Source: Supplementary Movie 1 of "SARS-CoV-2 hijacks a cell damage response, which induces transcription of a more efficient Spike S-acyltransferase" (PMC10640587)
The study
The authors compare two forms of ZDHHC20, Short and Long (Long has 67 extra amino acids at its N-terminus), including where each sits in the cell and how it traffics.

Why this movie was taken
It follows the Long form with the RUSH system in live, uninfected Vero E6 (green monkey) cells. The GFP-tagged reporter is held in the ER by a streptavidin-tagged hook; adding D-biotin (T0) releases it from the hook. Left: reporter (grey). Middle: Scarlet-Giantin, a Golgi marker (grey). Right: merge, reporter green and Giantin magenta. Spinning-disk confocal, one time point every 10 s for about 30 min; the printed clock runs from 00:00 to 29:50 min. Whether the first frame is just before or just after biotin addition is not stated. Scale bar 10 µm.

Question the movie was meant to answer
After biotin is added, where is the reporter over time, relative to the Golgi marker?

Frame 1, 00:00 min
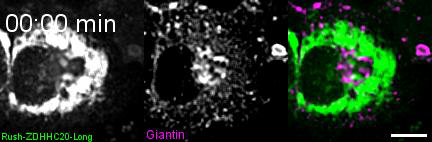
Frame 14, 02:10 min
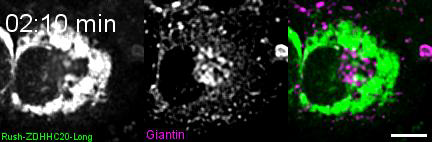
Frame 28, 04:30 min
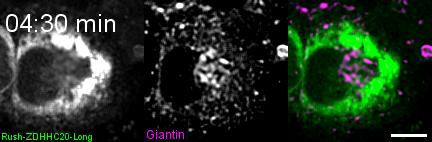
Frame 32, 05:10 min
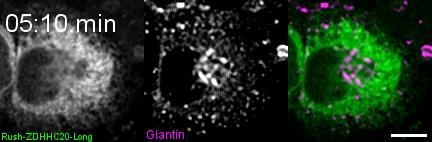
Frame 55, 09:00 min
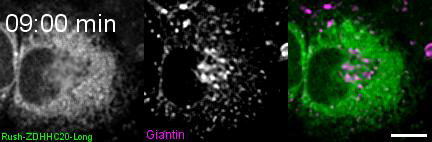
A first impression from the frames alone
Small reporter clusters shrink minutes before the large masses collapse. The frames show the patch between nucleus and Golgi getting smaller from 00:00 through 02:30 to 03:20, and gone by 04:10. Faint patches over the nucleus are visible to 02:30 and fade by about 03:20. The large saturated masses still look intact then. This revises the notes, which called the early patches stable. Inference: release begins well before the visible collapse, and cluster size sets when each one dissolves, as expected if biotin thins a cross-linked streptavidin network from its surface. The apparent threshold collapse may partly be saturation hiding steady loss from large masses.

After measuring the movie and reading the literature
Small reporter clumps melt before large masses
In the two cells filmed, biotin has no clear visible effect on most of the trapped protein for about three minutes, then small clumps melt away within about a minute and the largest masses follow one to two minutes later, but whether size itself sets the order is not settled.

The reader's order is right; the timing is not; the cause is open.

Before release the reporter sits in bright ER masses around the nucleus, with small patches in the Golgi pocket and specks over the nucleus. The patches were said to shrink from the start. After drift correction, the pocket patch instead keeps its total signal for three minutes (excess 6208 at frame 1, 6212 at frame 20) and falls to 2322 by frame 23. It does become tighter, with a brighter peak. The nuclear specks hold until frame 17 and are gone by 23. Only a faint pocket glow declines early.

Small clusters then disappear before large masses in 2 of 2 cells. In the main cell half-loss runs from frame 21-24 in small patches to 31-32 in the thickest masses; 34 of 36 object pairs follow thickness and none oppose it. In the Short-form cell 11 of 15 pairs agree and 3 oppose; its three smallest pieces are in the reverse order. The effect is therefore not peculiar to the Long form and says nothing about ZDHHC20 retention.

Does size cause the order? In the main cell thickness still predicts timing after position is included (0.47), and position adds little in x (0.13). In the Short cell the reverse holds: position stays at -0.74 and thickness drops to 0.21. Brightness ranks with time as well as thickness does. Two cells cannot separate these.

Saturation is a real worry but not enough alone. Rim pixels that never clip still fall about seven frames later in Short mass B than in bead A, and extrapolating the patch decay would need a roughly 128-fold brighter source to reach frame 31. Giantin sharpness shows no focus jump.

Cross-link reversal by biotin is the natural mechanism but untested here. Thinning from the surface is weakly supported: inside main-cell masses the deeper shells melt within about one frame of each other, although rims go early and one Short mass shows a gradient. Clipped area grows in both movies before collapse, and one unsaturated spot tightens and brightens.

The paper does not discuss this in the passages read, but Fig. 4k and Supplementary Fig. 4f picture it at 04:50. Their 'No Biotin' label and the dashed line near 50 s suggest that part of the early plateau precedes biotin, which weakens 'release begins well before the collapse'. The nearest paper opened reports biotin release from streptavidin condensates within minutes, without size order in the passages read. This is a modest caution about RUSH timing, from two cells.

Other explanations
1. Position or direction of biotin entry (about 30%). For: largest masses lie at one pole in both cells; Short cell partial x -0.74 against thickness 0.21; pixelwise x 0.51 and -0.72. Against: in the main cell x drops to 0.13 once thickness is included while thickness stays at 0.47 given position, and pocket patches melt 7-10 frames before nearby masses.
2. Clipping plus one common decay (about 15%). For: up to half the pixels in large-mass ROIs are saturated, brightness ranks with time, and mass B clips increasingly near melting (72 px at frame 24). Against: pocket-patch decay extrapolated exponentially needs a source about 128 times the pocket patch scale to delay clipped half-loss to frame 31; 8 times gives frame 26. The extrapolation assumes the fast decay persists. Summed in-plane signal does not rise on release (895782 to 844281 main; 454226 to 380951 Short), though material may leave the plane. Clipping may add several frames.
3. Focus or z movement (about 5%). Giantin sharpness steady; same order in a second cell; not excluded for any single patch.
4. Ripening, small feeding large (about 5%, may coexist). For: pixels above 250 rise before collapse in both movies (144 at frame 4 to 392 at frame 24 in Short). Against: the small Short nuclear spot itself brightens, 62 to 106, before falling.

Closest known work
Nearest: PMC13232182 (opened), engineered streptavidin condensates that release SBP-tagged cargo on biotin with half-times of 1.1-3.6 min. Same chemistry and time scale; cytosolic, and no size order in the passages read; it says kinetics depend on condensate fluidity. What remains new: the small-before-large order among ER clusters within single RUSH cells.
PMC6542540 (opened): biotin reverses SBP-streptavidin organelle clustering in 20-30 min; no size order in passages read.
PMC12708715 (opened): faster, more uniform release between cells with a more permeable biotin ester; supports an entry lag, not order within a cell.
PMC7390636 (opened): hooked cargo in small puncta, interpreted as ER exit sites; no dissolution order in passages read.
PMC7900420 (opened): same Ii hook with ABCG2; no cluster melting in passages read.
PMC3618057 (opened): static ER membrane stacks from YFP-Langerin, mobility restored with monomeric YFP; supports cross-linked ER stacks.
Original RUSH paper not opened.

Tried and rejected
Steady early shrinkage: not seen in the excess-signal trace. Focus jump: no sign. Clipping alone: simulated twice, falls short unless extreme. Surface-inward front: shell timings mostly synchronous, with the exceptions listed. Size independent of position: holds in the main cell, not clearly in the Short cell. My earlier statement that bead A and mass B are 'barely clipped' holds only for the early plateau: mass B has 61-72 clipped pixels at frames 22-24, so I replaced it with never-clipped rim pixels. Ten searches found no report of size-ordered melting in RUSH; they match titles and abstracts only.

